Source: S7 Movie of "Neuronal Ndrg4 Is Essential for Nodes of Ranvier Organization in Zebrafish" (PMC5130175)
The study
The authors disrupt ndrg4 in zebrafish embryos, by CRISPR mutation or by morpholino knockdown, and examine the axons of the posterior lateral line nerve (PLLn), their Schwann cells and the vesicles inside the axons.

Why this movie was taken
It is the control recording for a comparison of vesicle traffic with ndrg4 morphants. The embryo was injected at the one-cell stage with Rab5::YFP mRNA, so early endosomes (Rab5-positive vesicles) are fluorescent, shown in green. In this paper "control" can mean wild type, non-mutant sibling or mismatch-morpholino-injected; which applies here is not stated. The live, anaesthetised embryo, 48 hours post fertilization, is embedded in agarose and imaged by confocal microscopy at 28°C. Single panel, lateral view of the PLLn, anterior left, dorsal up. The caption gives one image every 425 ms for 2 minutes; the file has 91 frames, about 39 s at that interval, so the exact span is uncertain. No clock or scale bar is evident in the frames seen.

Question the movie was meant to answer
Do Rab5-positive vesicles move along the nerve in a control embryo, and if so how, in which direction and how fast?

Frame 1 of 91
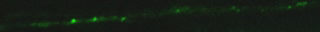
The posterior lateral line nerve is a bundle of sensory axons running from cell bodies in a ganglion behind the ear to the hair-cell organs along the trunk and tail, accompanied by Schwann cells. These axons are too long for diffusion to serve well, so motors haul vesicles along microtubules. From work in other axons, microtubule plus ends point away from the cell body, so kinesins generally carry cargo toward the tail and dynein carries it back toward the ganglion. Rab5 is a GTPase that, when active, binds early endosomes, which receive and sort freshly internalised membrane and receptors. Rab5::YFP therefore lets this control embryo show whether those endosomes travel, which way and how fast, as a baseline for ndrg4 morphants.

At the start, Rab5 is unevenly distributed along the nerve: three compact bright spots lie in its anterior part, with weaker spots and elongated patches farther toward the tail. The compact spots are probably single endosomes or tight clusters, while the fainter signal between them could be cytosolic Rab5 or endosomes too small or out of focus to resolve. Because the mRNA was injected at the one-cell stage, some signal may belong to Schwann cells. A single frame cannot separate moving endosomes from parked ones.

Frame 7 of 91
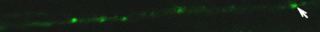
Rab5 endosomes in this nerve show several behaviours at once: fast retrograde travel, slow tailward drift and parking. From the middle of the nerve, a small endosome runs toward the ganglion, covering about 15% of the visible length in four frame intervals. It then slows beside a nearly stationary Rab5-rich patch, where it can no longer be distinguished; it may have paused, fused or simply overlapped with the patch. Such a sustained one-way run fits dynein pulling along microtubules and is hard to explain by diffusion.

Of the three anterior spots, the middle one creeps tailward roughly ten times more slowly, perhaps because kinesin is opposed by dynein or tethers. The first stays put and the third only jitters, so whole-embryo drift cannot explain these differences.

Near the tailward end, the authors' arrow now marks a bright Rab5 endosome. It may have just arrived from farther tailward, where a bright spot lay one frame earlier, but brightening of the existing patch is also possible.

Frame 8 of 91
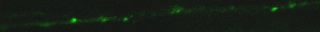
The arrowed Rab5 endosome is now running toward the ganglion, covering about 6% of the visible nerve in one frame interval. That is faster than the average of the earlier retrograde run. A weaker Rab5 patch remains where it was, so the bright signal there was probably a mobile endosome overlapping a more static one. This favours the arrival suggested in the last note over simple brightening of the patch, and the endosome seems to have passed that patch without being captured.

The endosome stays compact and bright while following the line of the nerve, as expected of an intact vesicle probably carried by dynein. With one step, another endosome entering focus cannot be fully excluded. Neither scale nor exact frame interval is known, so its absolute speed stays open.

The most anterior Rab5 spot holds its place and its neighbours shift only slightly, so the embryo itself has not moved.

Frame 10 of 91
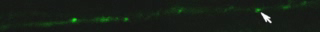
The arrowed Rab5 endosome keeps travelling toward the ganglion, but in bursts: after its earlier jump it almost stalls, advancing about 1% of the visible nerve in one frame interval, then covers about 4% in the next. It leaves no bright spot behind at each step, so this is very probably one vesicle in transit, which weakens the alternative of a second endosome entering focus. Such stop-and-go movement without reversal fits dynein-driven transport with brief pauses, perhaps from motor detachment, opposing kinesin or an obstacle in the axon. It is dimmer now, probably because it has shifted slightly in depth.

The weaker Rab5 patch behind it, which I called more static, now also creeps toward the ganglion, by about 2% over two intervals, so it is probably mobile cargo too, only slower. The first and third anterior spots hold their places, so neither movement is embryo drift.

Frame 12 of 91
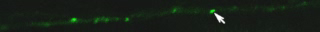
The arrowed Rab5 endosome accelerates toward the ganglion, covering about 9% of the visible nerve in one frame interval, its fastest step so far, then about 5% in the next. The bursts therefore continue without reversal, as expected if dynein stays engaged and its progress is briefly limited by load, opposing kinesin or crowding. On the way it overlaps a faint Rab5 patch, and weak signal remains near that site afterward, so it probably passed by rather than merging. It is brighter again, which fits a return to focus better than rapid recruitment of Rab5.

Behind it, the weaker patch keeps moving toward the ganglion at roughly 2% per interval but grows fainter, so slow and fast retrograde cargo share this nerve. Ahead, the mid-nerve endosome stays put, then shifts almost 2% toward the ganglion, perhaps ending a pause. The diffuse anterior Rab5 patch now resolves into at least two spots, either separating endosomes or a change in focus. The most anterior endosome remains parked.

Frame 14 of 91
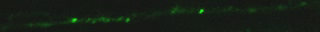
The arrowed Rab5 endosome, now without its arrow, has dropped out of its fast burst but keeps moving toward the ganglion, by about 1% and then 2% of the visible nerve per frame interval. It stays compact and bright, and moves through a stretch with little other Rab5 signal, so the slowdown needs no collision with another labelled endosome. Fewer engaged dyneins, kinesin pulling back or unlabelled obstacles could each explain it.

The weaker patch behind speeds up modestly, moving about 2.5% and then 3.5% per interval and narrowing the gap. I called it slow cargo, but "slow" and "fast" now look more like changing states of a vesicle than fixed classes. Such independent speeds suggest that local motor or track conditions set the pace.

The mid-nerve endosome fades into a diffuse patch without clear travel, more likely defocus than loss of Rab5. In the anterior cluster, faint spots shift slightly toward the ganglion while the most anterior endosome remains parked.

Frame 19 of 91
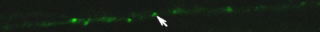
The arrowed Rab5 endosome resumes fast retrograde travel and apparently passes the mid-nerve patch without being held there. It covers about 4%, 5% and 5% of the visible nerve in successive frame intervals, overlapping the patch midway. It then halts for one interval beyond it before advancing another 2%. Its near-constant speed across the overlap suggests one vesicle, probably dynein-driven, passing on a separate track or in a neighbouring axon. It emerges smaller and dimmer, so a swap with a resident endosome, or some membrane left behind, remains possible. The patch is not lastingly brighter, however, making a change of focus simpler.

The weaker endosome behind keeps a steadier 1–2% per interval and brightens, supporting the idea that its earlier fading was defocus.

In the anterior cluster, a small endosome that had been almost still now leaves toward the ganglion at just under 1% per interval, as if dynein had engaged or a tether released. The brightest anterior endosome stays parked and the one at the cluster's tailward edge edges slightly tailward, ruling out embryo drift.

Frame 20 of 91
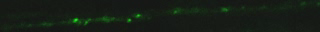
The arrowed Rab5 endosome is back in a fast retrograde burst, covering about 5% of the visible nerve in one frame interval. This matches its pace while passing the mid-nerve patch, so its brief halt beyond the patch was a pause, probably with dynein still attached or quickly re-engaged. It is larger and brighter again, while the patch stays in place and is little changed. That favours a change of focus over membrane left behind as the reason it had dimmed.

It now lies just tailward of the endosome at the cluster's tailward edge, which has not moved, and slightly dorsal to it. The two remain separate, so the mobile endosome may be on another track or in a neighbouring axon; whether it passes or stops is not yet known.

The weaker endosome behind keeps its slow retrograde pace, at about 1.5%. The brightest anterior endosome shifts about 0.5% tailward, within the jitter of parked cargo.

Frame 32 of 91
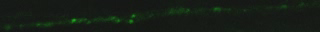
The arrowed Rab5 endosome has ended its run and parked. It advances another 1.5% of the visible nerve toward the ganglion, stops just dorsal to the endosome at the cluster's tailward edge, and holds there for about ten frame intervals, far longer than its earlier pauses. The two stay separate, so fusion is not seen. Dynein may have detached or been balanced by kinesin, or the vesicle may be tethered or blocked; the neighbour, which drifts about 1% tailward and then partly back, could be coincidental.

The weaker endosome behind also slows, to roughly 0.2% per interval, supporting switching between states rather than fixed classes. Within the mid-nerve patch, a small spot shifts about 4% tailward, suggesting slow, probably kinesin-driven anterograde transport. Near the tailward end, another spot appears to travel toward the ganglion, about 4% in the last two intervals, so retrograde traffic probably continues while the arrowed vesicle waits.

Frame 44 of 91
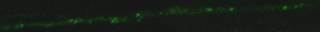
Fast retrograde transport is the main event of this interval. A bright Rab5 endosome enters from the tailward edge and runs toward the ganglion, probably on dynein, covering about 8%, 4% and 7% of the visible nerve in successive frame intervals. It then slows over the next few and almost stops in the sparse stretch between the tailward group and the mid-nerve endosomes. A second, smaller one ahead of it covers about 5% and becomes indistinguishable from the slower endosome that had trailed the arrowed one, which still advances at roughly 0.2% per interval.

The endosome already travelling near the tailward end covers another 3.5% toward the ganglion, pauses while the bright one overlaps and passes it, then apparently moves back tailward by about 4%. Kinesin probably took over from dynein there, although an exchange of identities during the overlap is possible.

The arrowed endosome stays paused near the ganglion-side cluster but takes one backward step of about 1% tailward and then holds. Its ventral neighbour creeps tailward by about 2%, to lie directly beneath it, and fades without visibly fusing. Their different timing argues against embryo drift. The brightest anterior endosome no longer stands out, its signal spreading over several spots through local rearrangement or defocus.

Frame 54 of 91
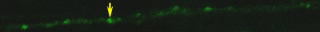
Tailward transport now comes to the fore: a Rab5 endosome enters from the ganglion-side end, where the authors first mark it, and runs through the anterior cluster. After starting at about 2% of the visible nerve per frame interval, it covers about 5–7% in each of several successive intervals. That direction fits kinesin, and the pace rivals the fast retrograde bursts. It overlaps resident spots on the way, one of which had been creeping tailward nearby, so the linking there leans on the authors' arrows. It then almost stalls on a resident Rab5 patch, where stopping, fusion and passing cannot be told apart. Behind it, two further spots at the ganglion-side end give way to one large bright spot, by convergence or overlap.

Near the tailward end, the endosome that had turned back hesitates, then runs about 7% farther tailward over three intervals.

Retrograde traffic continues alongside. The endosome that had stopped in the sparse stretch resumes, covering about 4.5% in two intervals before it becomes indistinguishable from its bright neighbour. Part of the diffuse mid-nerve patch also separates and creeps about 3% toward the ganglion. The first arrowed endosome stays parked and dims, ruling out embryo drift.

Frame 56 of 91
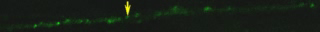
Kinesin-like transport carries the arrowed Rab5 endosome clear of the resident patch: it advances tailward by about 1.5% of the visible nerve and then nearly 4%, while Rab5 signal stays behind at the old site. This resolves the earlier ambiguity in favour of passing, though brief contact or membrane exchange remains possible. The endosome emerges small and dim, more easily explained by a change in depth than by rapid Rab5 loss.

Two more endosomes move tailward near the ganglion-side end. One advances about 1.5–2% per interval; the other apparently covers 6% and then 4.5%, rivalling many retrograde steps. Both may have come from the single large spot there, either as two overlapping vesicles separating or one dividing, although the faster one's origin is inferred from one step. Different motor engagement or different axons could explain their paces.

Near the tailward end, the reversed endosome slows from about 1% to 0.3%. The bright mid-nerve endosomes stay parked, ruling out embryo drift.

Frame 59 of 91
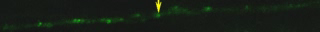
Kinesin-like transport of the arrowed Rab5 endosome slows, then apparently surges. It advances tailward by about 2% and then just over 1% of the visible nerve, closing on the first arrowed endosome, still parked from its own retrograde run, until the two overlap. It then reappears more than 6% farther on, as fast as in its first run through the anterior cluster, while Rab5 signal stays at the parking site. This fits a vesicle held up and then passing without lasting capture. Because it lands on another Rab5 spot, the part of the mid-nerve patch that has been creeping toward the ganglion, which becomes more compact and brighter, that last step relies partly on the authors' tracking.

Other cargo also moves tailward. Nearer the ganglion, the faster endosome drops from about 3.5% to 1% per interval on reaching a Rab5-rich cluster, possibly through crowding or motor disengagement. Tailward of the bright mid-nerve endosome, a faint one probably leaves a parked state, moving about 1% and then nearly 5%; a retrograde arrival is less likely. The reversed endosome disappears near the tailward edge, through exit or defocus. The bright mid-nerve endosome stays parked, excluding embryo drift.

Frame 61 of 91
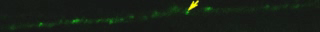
Kinesin-like transport carries the arrowed Rab5 endosome on in another surge: it runs tailward by about 6% of the visible nerve, then nearly 3%. It skirts the ventral edge of the diffuse mid-nerve Rab5 patch and emerges still compact, while that patch stays behind. The site it left also returns to a faint, diffuse patch. Its brief brightening was therefore probably the overlapping vesicle, which supports the authors' tracking of the previous step. A separate track or neighbouring axon would let the vesicle pass, though brief contact cannot be excluded.

Farther tailward, the faint endosome that had left its parked state also surges, by about 5%, then slows to about 1.5%. Changing motor engagement or local load could produce such bursts in either cargo.

Retrograde transport resumes behind them. The endosome parked where the first arrowed one stopped, probably that same vesicle, leaves toward the ganglion at about 1% per interval. Its long stop therefore looks more like a pause than an end point, although the recent overlap makes identity uncertain. The bright mid-nerve endosome ahead of the arrowed one stays parked, excluding embryo drift.

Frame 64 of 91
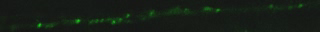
Kinesin-like transport carries the arrowed Rab5 endosome, now without its arrow, past the bright parked mid-nerve endosome. It runs tailward by about 5%, 3% and then 2% of the visible nerve, slipping along the resident's ventral side and emerging compact while the resident stays put. Lasting fusion or capture is therefore unlikely, although brief contact remains possible. It keeps slowing in the sparse stretch beyond, so crowding by other labelled endosomes cannot be the whole reason; changing motor engagement or unlabelled obstacles might be.

Near the ganglion-side end, two more endosomes probably run tailward. One appears compact ahead of a resident spot, perhaps having just left it, and covers about 4% and then 2% to reach a resident endosome in the anterior cluster; the other, fainter, follows from the edge by about 3% per interval to that first resident spot. Each resident becomes compact and bright on the arrival. Overlap or docking would look the same.

Retrograde traffic continues in parallel: a bright endosome apparently enters from the tailward edge and covers about 6% toward the ganglion in one interval, probably on dynein. The endosome that left the first arrowed one's parking place advances over 1% more, then pauses at the anterior cluster.

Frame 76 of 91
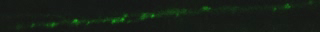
Opposing transport now crosses within this nerve. The previously arrowed Rab5 endosome, probably on kinesin, resumes its run after a slow interval and moves tailward by about 4–6% of the visible nerve in each of three intervals. Meanwhile the endosome that entered from the tailward edge keeps moving toward the ganglion for seven intervals, at about 3% each on average, slowing midway to near 1% before a last step of over 5%. They pass each other in the sparse stretch and both remain compact or recover afterward, so lasting fusion is unlikely, as expected on separate tracks or in neighbouring axons. The tailward runner probably joins the tailward group, where two endosomes then stay nearly parked. The retrograde one disappears just tailward of the bright parked mid-nerve endosome, which brightens briefly, so overlap, docking or defocus could each explain the loss.

Near the ganglion-side end, one endosome creeps tailward by about 1%, then apparently reverses and covers about 5% toward the ganglion. In the anterior cluster, another shifts 2% toward the ganglion and partly returns, so it is not rigidly anchored. Intermittent dynein–kinesin competition could explain both. A third, farther along that cluster, stays put, excluding embryo drift. Rab5 spots now form a group on the ganglion side of the diffuse mid-nerve patch, where the part that separated from it had crept.

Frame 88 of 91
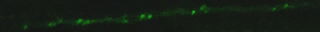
Retrograde transport, probably dynein-driven, dominates this interval. A bright Rab5 endosome enters from the tailward edge, passes through the tailward group and runs toward the ganglion for eight frame intervals, covering nearly 40% of the visible nerve, mostly in steps of 3–8%. It is faint midway, where its linking is least certain, then compact and bright again as it passes the parked mid-nerve endosome. It ends on a small spot just beyond, which had moved about 4% tailward earlier. The parked endosome stays in place, so passage without lasting capture recurs.

Two other endosomes also move toward the ganglion. One emerges from the ganglion-side edge of the diffuse mid-nerve patch, advances about 2%, nearly stalls, then moves another 3% to a resident spot. That spot becomes brighter and stays put, so the traveller has probably paused there, but docking, fusion and overlap look alike. In the anterior cluster, one leaves a long-parked site at about 2% per interval and closes on the brightest endosome there.

Tailward transport reappears at the end: a compact endosome leaves the tailward edge of the anterior cluster and moves about 3% to lie beside the brightened resident. The brightest endosome of the anterior cluster only jitters by about 1%, excluding embryo drift.

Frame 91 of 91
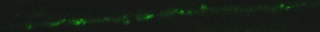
Opposing transport crosses again as the recording ends. The bright Rab5 endosome just ganglion-side of the parked mid-nerve endosome continues its probably dynein-driven run through the diffuse patch, covering about 4%, 6% and 4% of the visible nerve. Meanwhile the compact endosome that had just reached the bright resident nearer the ganglion runs on tailward, by about 4% per interval, probably on kinesin, leaving the resident parked. Either identity assignment leaves the two past each other without lasting fusion, and the resident elongates as the retrograde traveller probably reaches it. No bright spot stays at the traveller's starting site, but a weaker retrograde spot follows behind.

In the tailward group, an endosome slips ventrally past its neighbour, slowing from 2% to about 1% per interval, while the neighbour shifts 2% toward the ganglion and partly returns. The most anterior endosomes creep tailward as the parked mid-nerve endosome holds, so embryo drift is unlikely.

In this control nerve, Rab5 endosomes thus move both ways in bursts among parked cargo, consistent with switching kinesin and dynein activity. Absolute speeds remain unresolved without a scale or confirmed interval.

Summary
Lateral line axons move early endosomes over distances too long for diffusion, using, as known from other axons, dynein toward the cell body and kinesin toward the tail. Times assume 425 ms per frame and would be about three times longer if the file spans 2 minutes. At 0 s, Rab5 endosomes form compact spots and diffuse patches. From about 2.6 to 8 s (frames 7–20), one runs toward the ganglion in bursts, crossing roughly half the visible nerve and passing the mid-nerve patch. It parks beside the anterior cluster, steps slightly tailward at about 15 s (frame 36), and probably creeps toward the ganglion again after about 25 s (frames 59–63). From about 20 to 29 s (frames 47–69), another enters at the ganglion-side end and runs tailward almost to the far end, passing resident endosomes. Three more long retrograde runs start at the tailward edge (from about frames 37, 63 and 80). Opposing endosomes cross near 28 s (frames 67–68) and again near 38 s (frames 89–91), while others stay parked. The bursts, pauses and occasional reversals fit changing engagement of opposing motors, though no motor was labelled or disrupted.

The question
Partly answered. Rab5 endosomes clearly move along this control nerve, both toward the ganglion and toward the tail, in stop-and-go runs among parked endosomes. The two arrowed endosomes kept the same average pace, nearly 4% of the visible nerve per frame interval, retrograde in frames 7–20 and anterograde in frames 50–66, with steps up to about 9% and 7%. Long retrograde runs outnumber long tailward ones here, about four to one, but many shorter tailward runs occur and crowding hides identities. Cultured hippocampal axons also show two-way Rab5 movement with a retrograde bias (PMC6385319). Absolute speed cannot be given without a scale and confirmed interval: the morphant file, under the same stated timing, holds four times as many frames. That morphant movie also shows runs both ways, but its scale and timing may differ, so these two files cannot show what ndrg4 loss changes in speed or frequency.

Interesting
1. Endosomes pass parked Rab5 patches and each other without lasting capture (frames 14–20, 54–64, 67–68, 86–91). This could mean separate tracks or axons, or selective docking. Passing is fairly certain, the reason is not. Test: label single axons sparsely and photoconvert individual endosomes.

2. Some endosomes change pace or reverse. The one trailing the first arrowed endosome moves at 1–3% per interval, slows to 0.2%, and is parked by about frame 47, becoming the bright mid-nerve endosome. One near the tailward end turns around near frames 37–40. Both motors may ride on one vesicle. Pace changes are convincing; the turnaround is moderately certain because spots overlap. Test: image faster in single axons while acutely inhibiting dynein or kinesin.

3. A diffuse mid-nerve Rab5 patch persists from frame 1 to 91 while vesicles pass it, yet part of it creeps 5–6% toward the ganglion between about frames 46 and 65. It could be a reservoir that releases endosomes, slow axonal cargo, or Schwann cell endosomes. Persistence and creep are clear; identity is a guess. Test: restrict Rab5 reporters to neurons or Schwann cells, alongside a membrane marker and volume imaging.

